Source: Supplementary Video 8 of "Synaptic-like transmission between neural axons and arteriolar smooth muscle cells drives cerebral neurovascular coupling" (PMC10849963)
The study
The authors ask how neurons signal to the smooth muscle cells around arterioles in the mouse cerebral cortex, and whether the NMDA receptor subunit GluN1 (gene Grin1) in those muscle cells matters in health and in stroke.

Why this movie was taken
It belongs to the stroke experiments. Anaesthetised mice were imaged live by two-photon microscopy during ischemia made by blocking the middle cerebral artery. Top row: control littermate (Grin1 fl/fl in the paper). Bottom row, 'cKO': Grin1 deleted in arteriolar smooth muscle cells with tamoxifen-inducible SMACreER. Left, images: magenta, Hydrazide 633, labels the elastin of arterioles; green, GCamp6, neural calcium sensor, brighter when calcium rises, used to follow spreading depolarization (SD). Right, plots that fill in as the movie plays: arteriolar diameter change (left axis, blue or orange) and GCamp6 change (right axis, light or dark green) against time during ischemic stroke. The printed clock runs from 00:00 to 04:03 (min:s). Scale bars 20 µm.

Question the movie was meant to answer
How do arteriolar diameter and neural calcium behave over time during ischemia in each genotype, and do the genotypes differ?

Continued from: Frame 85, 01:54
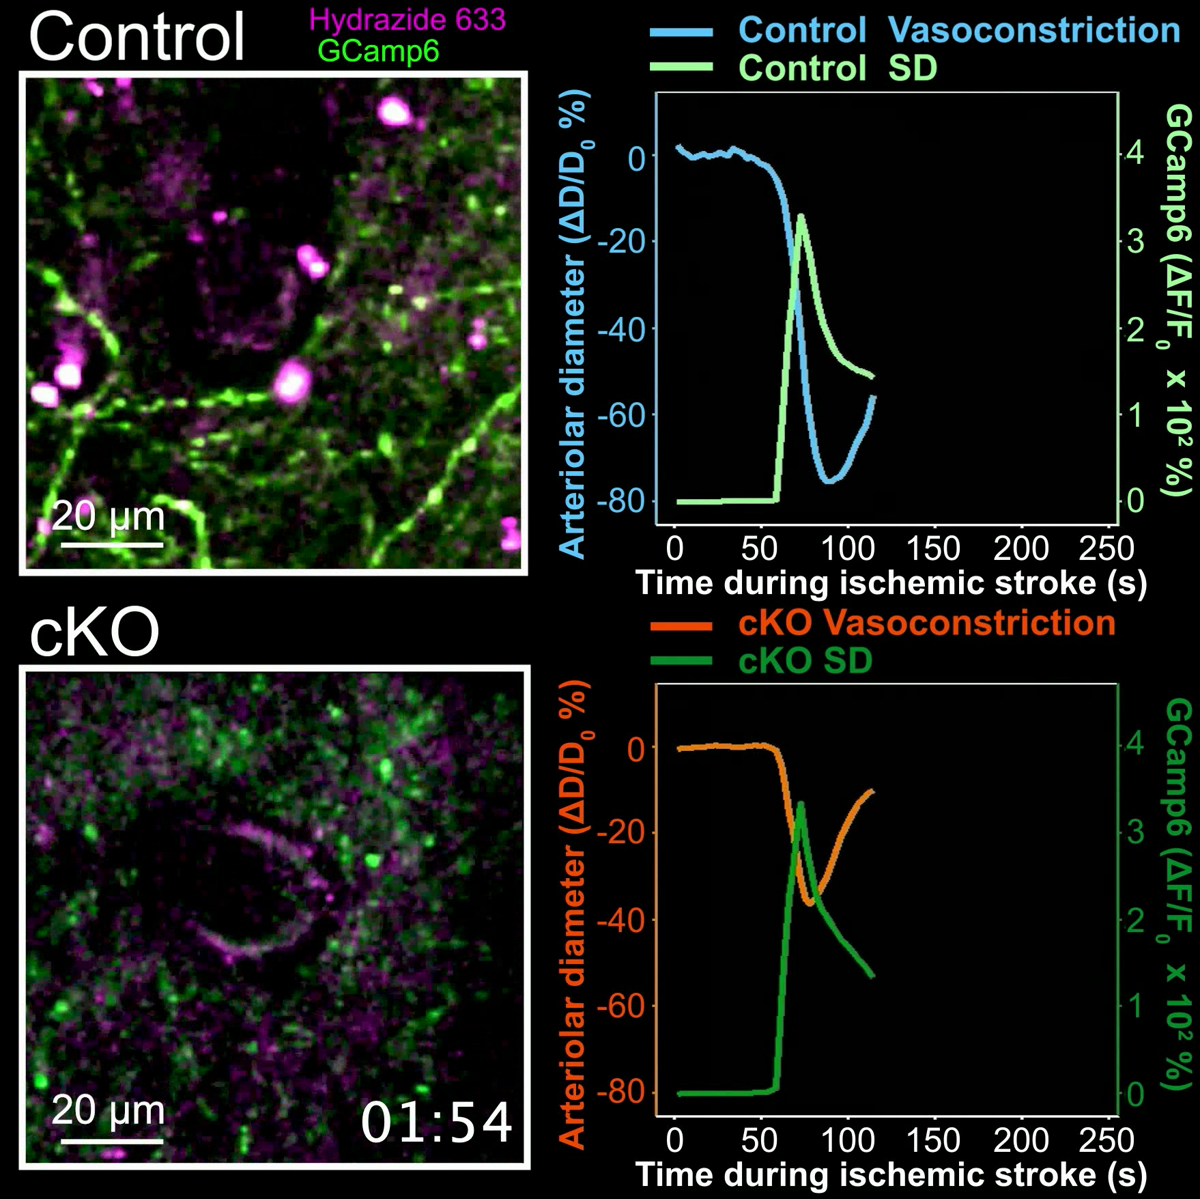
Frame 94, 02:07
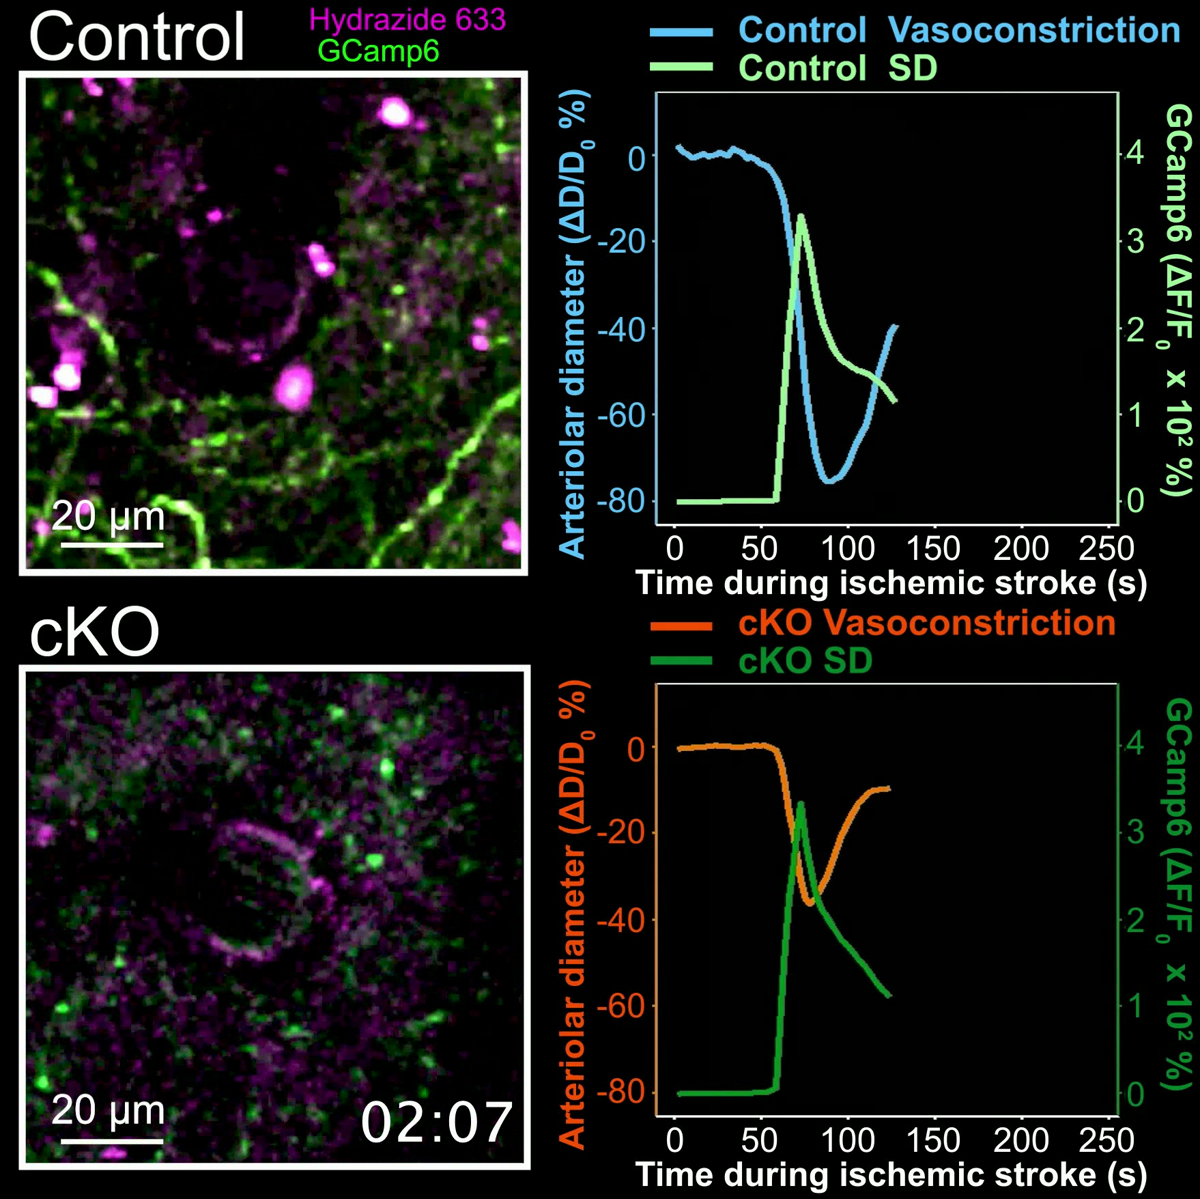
Control smooth muscle is now relaxing at its fastest pace so far, while cKO muscle has settled just short of its starting diameter. Control diameter climbs from about −56% to −40%, and its elastin opens from a U into a rounder, smoother outline, as expected when the wall unfolds. The cKO diameter levels off near −10%, so the gap shrinks to about 30 points. That residual narrowing may reflect low perfusion pressure distending the vessel less, or lingering tone. By the radius estimate, conductance is about 13% of baseline in control and 66% in cKO.

The GCamp6-bright strand beside the control vessel fades while others stay bright, so the widening wall has probably pushed it out of focus; nearby deposits also shift slightly outward.

Control neural calcium falls faster as its arteriole reopens, to about 115%, against 110% in cKO. The divergence I noted at 01:54 has thus largely closed. Returning flow could be helping calcium clearance, but such a small, brief difference is weak evidence.

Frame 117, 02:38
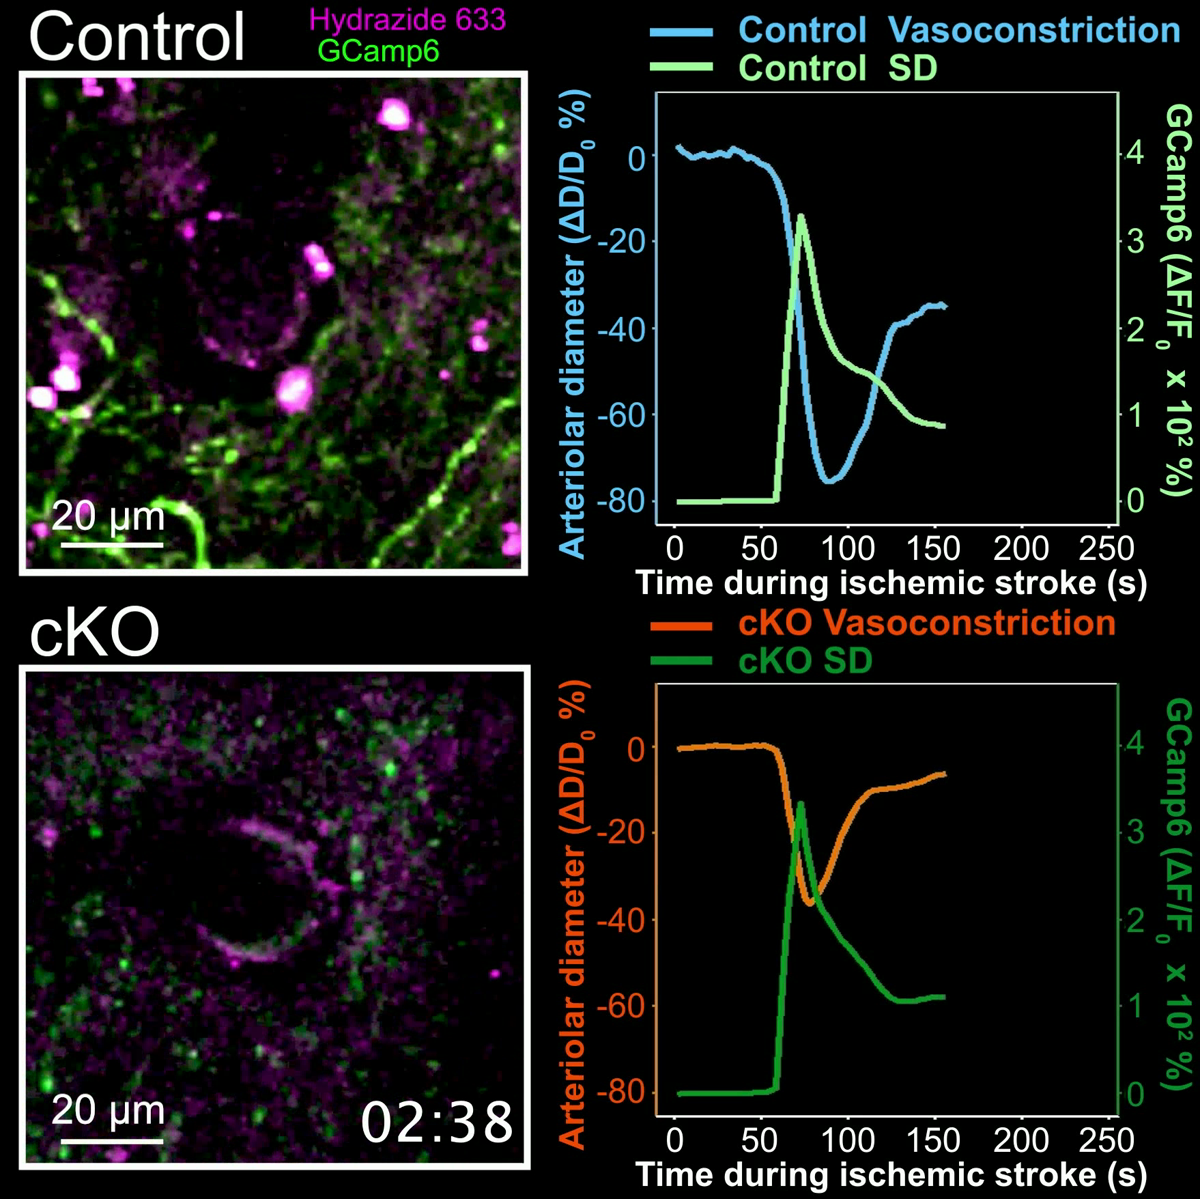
Control smooth muscle has nearly stopped relaxing while its arteriole is still well short of its starting width. The fast reopening ended around 02:10. Since then control diameter has crept only from about −40% to −35%, where it flattens, and the elastin keeps much the same U shape. cKO muscle gives up a little more of its residual tone, from −10% to about −6%, and its elastin still borders a broad lumen. The gap holds near 29 points, and control now rests about where cKO was at its narrowest. By the radius estimate, conductance is roughly 18% of baseline in control and 78% in cKO. Lingering glutamate acting on muscle GluN1, slow calcium clearance from the muscle or low perfusion pressure could each hold control narrow.

Neural calcium also settles well above baseline, near 87% in control and 110% in cKO, so many neurons probably remain stressed. The wider cKO vessel sits beside the higher neural calcium, which weakens my 01:54 guess that better flow speeds calcium clearance.

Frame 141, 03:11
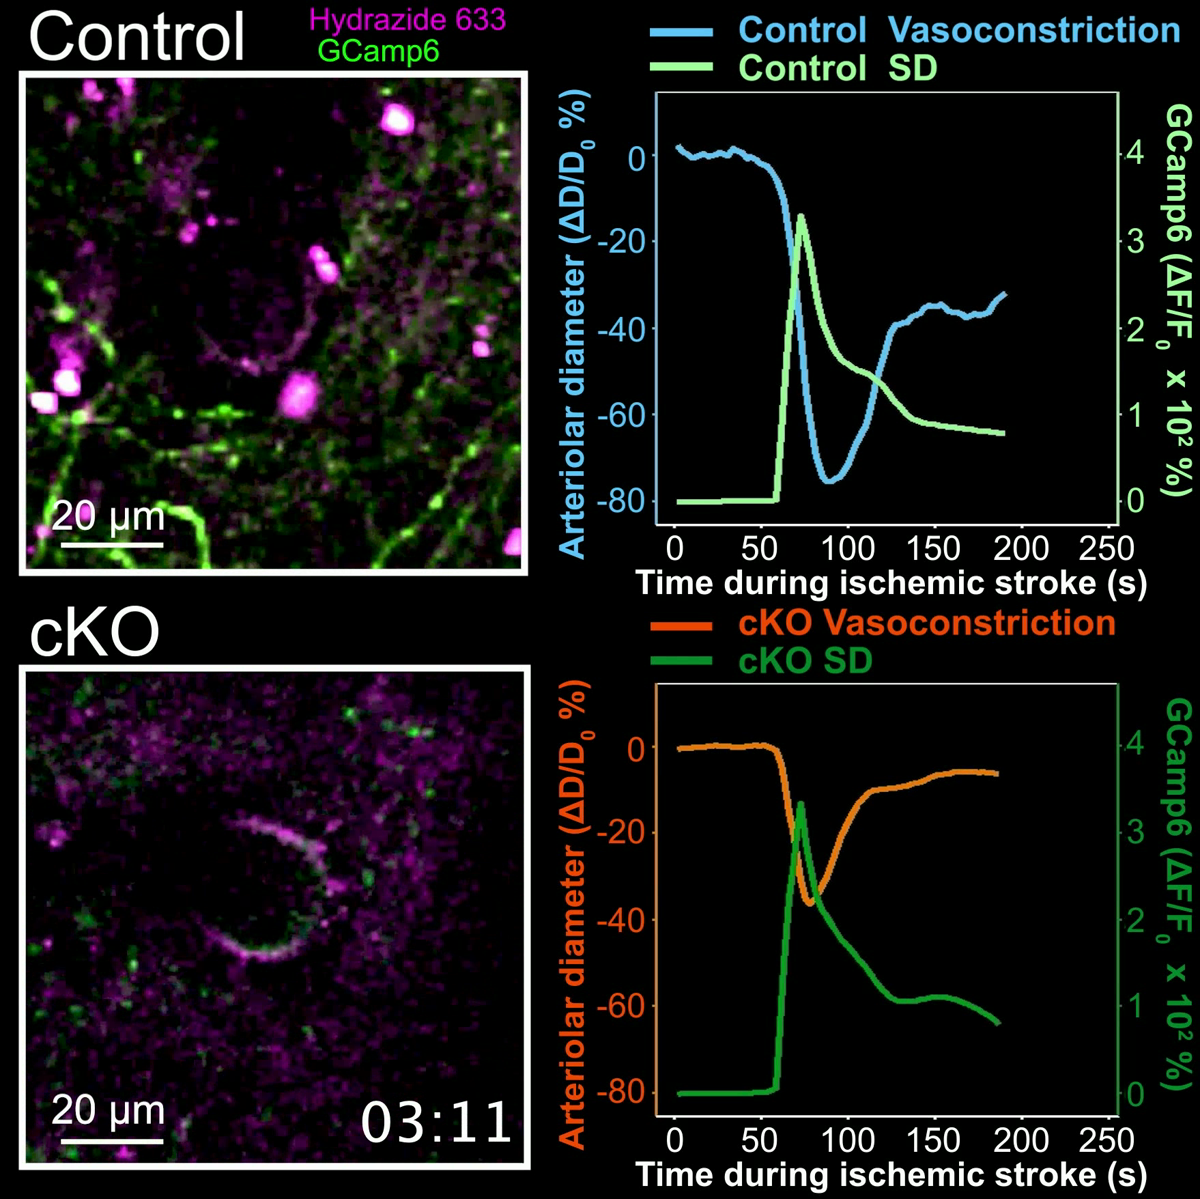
Control smooth muscle is holding residual tone at a near standstill, while cKO muscle has settled close to its starting width. Control diameter slips from about −35% to −37%, then turns up in the last several seconds to about −32%; swings this small could be ordinary tone fluctuation, and its elastin keeps the same open U. The cKO diameter stays flat near −6%, with a smooth elastin arc around a broad lumen. The gap is about 26 points, leaving an estimated 21% of baseline conductance in control against 78% in cKO. Low pressure alone is a weaker explanation for the control's narrowing, because the cKO vessel nearly recovers under the same kind of occlusion, although its severity could differ between mice.

Neural calcium in cKO had not settled, as I wrote at 02:38: it falls from about 110% to 80%, and its neuropil dims, while control eases to 79%. Neurons are again matched, so the lasting narrowing is not explained by higher neural calcium, and probably reflects persistent contraction in muscle that retains GluN1.

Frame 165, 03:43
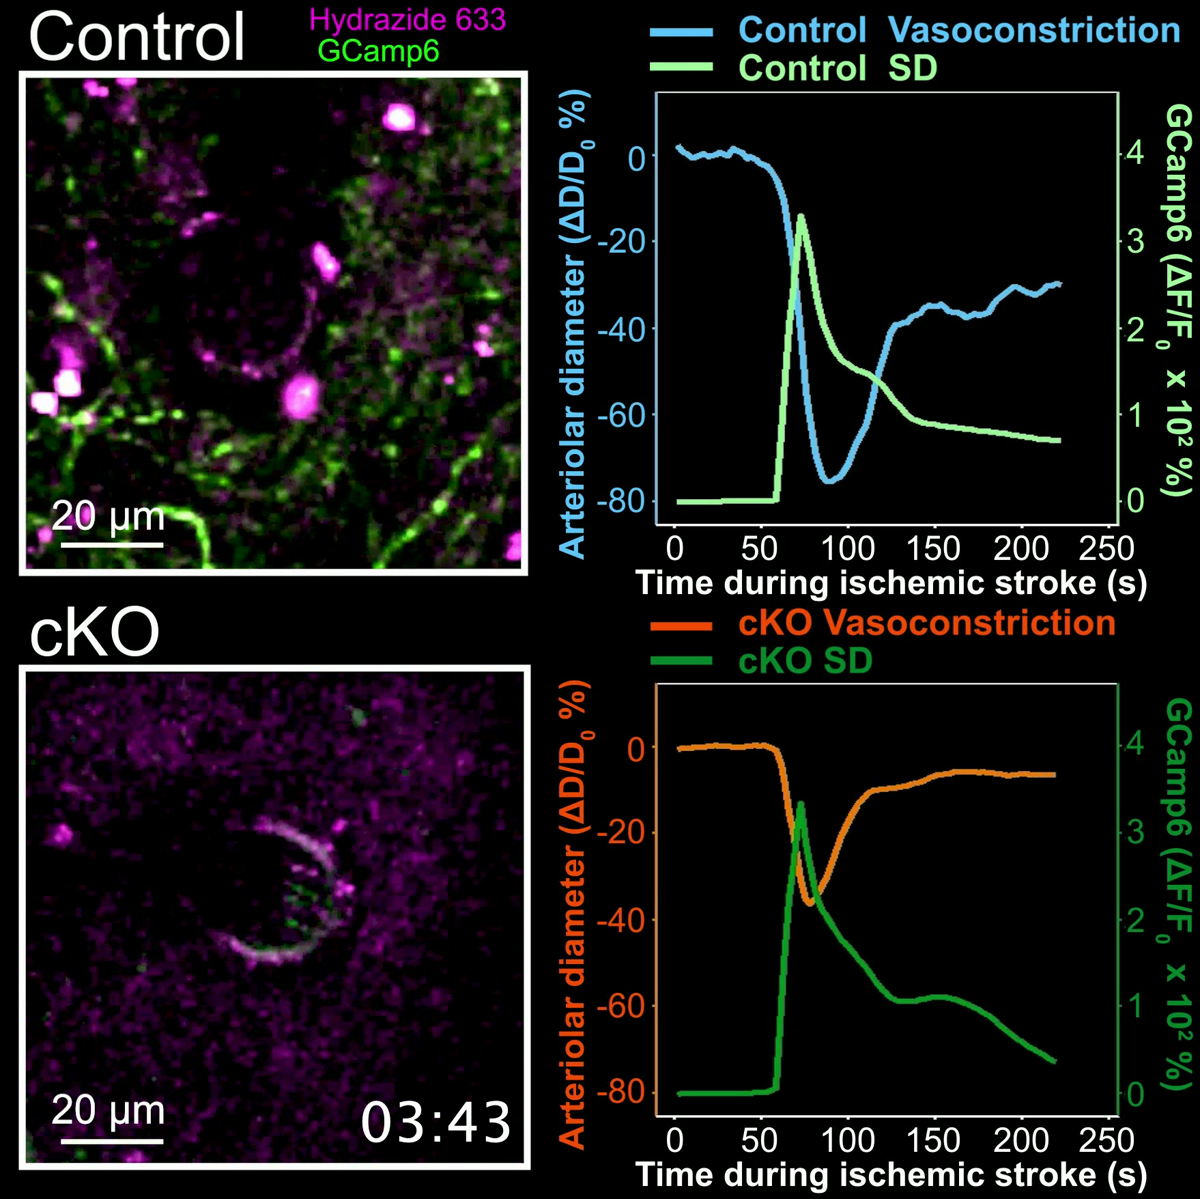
Control smooth muscle is giving up its residual tone only very slowly, and its arteriole is still clearly narrower than the nearly recovered cKO vessel. Control diameter rises from about −32% to −30%, with a brief dip between, as its elastin spreads into a slightly rounder U. The cKO diameter holds near −6 to −7% around a broad lumen. The gap is now about 23 points, leaving roughly 24% of baseline conductance in control against 76% in cKO. Since 02:38 control has gained only about 5 points, a pace that fits either lingering contraction that is slowly fading or a vessel held narrow by low pressure.

Neural calcium separates again, so the match at 03:11 was only a crossing. In cKO, GCamp6 falls from about 80% to 37% and its neuropil looks nearly dark, while control eases only from 79% to 70%. Delayed benefit from better flow could now be fuelling calcium pumps in cKO, which partly revives my 01:54 guess. Focus drift could contribute, however, since the cKO elastin shifts slightly and flecks reappear inside its arc.

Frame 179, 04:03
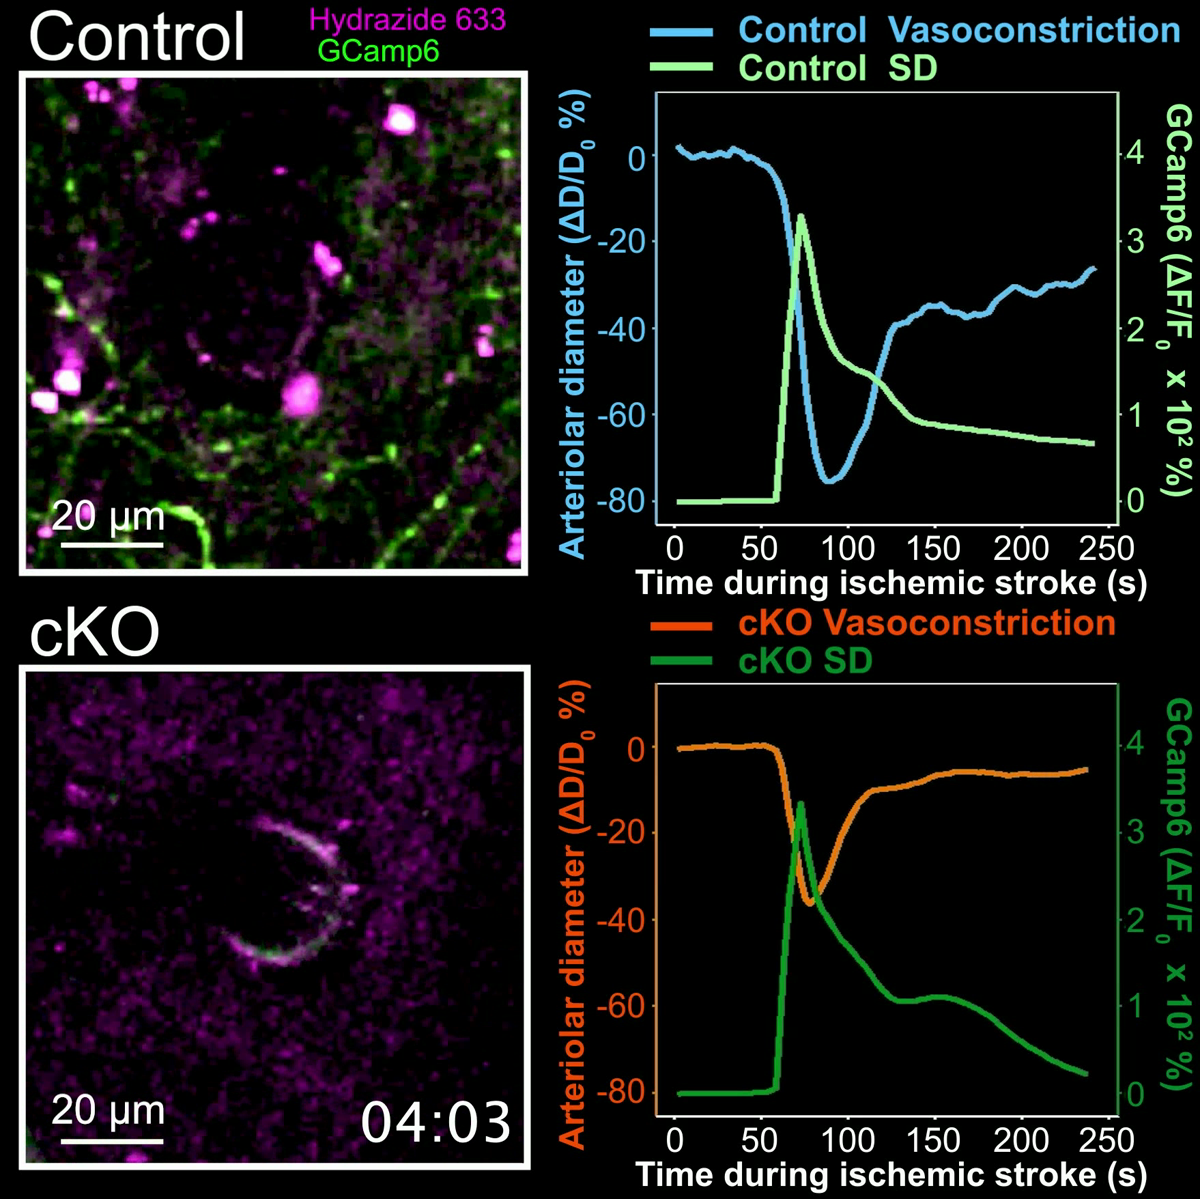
Control smooth muscle is still giving up tone slowly, while cKO muscle stays almost fully relaxed. Control diameter holds near −30% at first, then rises to about −26% in the last several seconds, a gain of roughly 10 points over the past minute. The cKO diameter edges to about −5%, leaving an estimated 30% of baseline conductance in control against 81% in cKO.

Neurons in cKO keep losing calcium signal, from about 37% to 23%, while control barely moves, from 70% to 67%. Better flow could support that clearance, but the cKO neuropil was already nearly dark, and focus drift or dimming of the sensor could contribute.

Overall, SD of similar size and timing met a deeper, longer constriction where muscle kept GluN1 (−76% against −36%). That fits glutamate acting on the muscle to amplify a partly GluN1-independent contraction, though one vessel per genotype only illustrates it.

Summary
Smooth muscle sets arteriolar diameter, and so the flow reaching nearby neurons. During ischemia, neurons and arterioles stay quiet for the first minute. SD then arrives: a front sweeps past the cKO arteriole at 01:02, and by 01:04 calcium-loaded neuropil surrounds both vessels. The plotted calcium rise begins near 59 s and peaks near 330% in both at about 74 s, but the neuropil itself is brightest at 01:04–01:05 and then dims, so the traces are probably smoothed. Elastin in both arterioles starts to narrow at 01:05, at first equally (traces −18% in control and −15% in cKO), perhaps because potassium depolarizes their muscle.

The vessel walls separate from 01:09. cKO muscle stops contracting (trace −36% at about 80 s) and relaxes to −10% by 01:54. Control muscle completes most of its closure by 01:13, bunching its elastin, and its trace bottoms near −76% at 90 s. It reopens from about 01:46, quickly until 02:10 and slowly afterwards. At 04:03, diameters are −26% and −5%. This fits glutamate acting on muscle GluN1 to deepen and prolong a shared contraction. This movie shows neither glutamate nor muscle calcium, but a separate recording from the same study (Supplementary Video 9) shows muscle calcium in ischemia peaking near 65% in control and 15% in cKO.

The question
The movie answers this partly. It clearly shows a sequence of SD, constriction and incomplete recovery in both genotypes, with deeper and longer constriction in control. Frames at 01:05 (similar early narrowing), 01:13 (elastin about 59% against 43% below its starting width), 01:17 (traces −60% against −36%), 01:54 (−56% against −10%) and 04:03 show the difference. The elastin agrees with the traces in direction and size, though it closes several seconds sooner. SD onset and size are nearly matched, so a weaker calcium surge does not explain the milder cKO response. Calcium decay is similar until about 01:46, then varies, ending lower in cKO (23% against 67%). With one vessel per genotype, the movie cannot establish a general effect, the receptor's mechanism or equal severity of ischemia.

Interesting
1. The control trace drifts down from 40–45 s, before SD, while cKO stays flat until nearly 60 s. The control elastin does not move visibly before 01:05, so smoothing is the likelier cause than muscle GluN1 sensing early glutamate. Low confidence in any early contraction. Test with raw, aligned traces across many vessels, a glutamate sensor and flow measurement.

2. As SD arrives, the dark rim of about 4 µm outside the control elastin closes within about a second (01:05). A smooth GCamp6-bright crescent then fills the space the wall vacates, and between 01:17 and 01:36 it gives way to a dark gap about 6 µm wide while the wall is still shut. Swelling tissue may first close the perivascular space, as swollen endfeet are thought to do in non-ischemic SD (PMC6594042); fluid may then enter it, as proposed for ischemia (PMC11163777). Low to moderate confidence, because focus could shift. Test with fluid tracer, a membrane label and volumetric imaging.

3. Control calcium forms a shoulder near 100–115 s, also visible as steady neuropil brightness from 01:28 to 01:46, then falls as the vessel reopens; the cKO trace plateaus near 130–160 s before falling. Beaded strands also become prominent in control by 01:46–01:54. Clearance may depend on returning flow, and beading may mark injury or simply axonal varicosities. Low confidence. Test by manipulating flow after SD and imaging calcium alongside a structural marker.

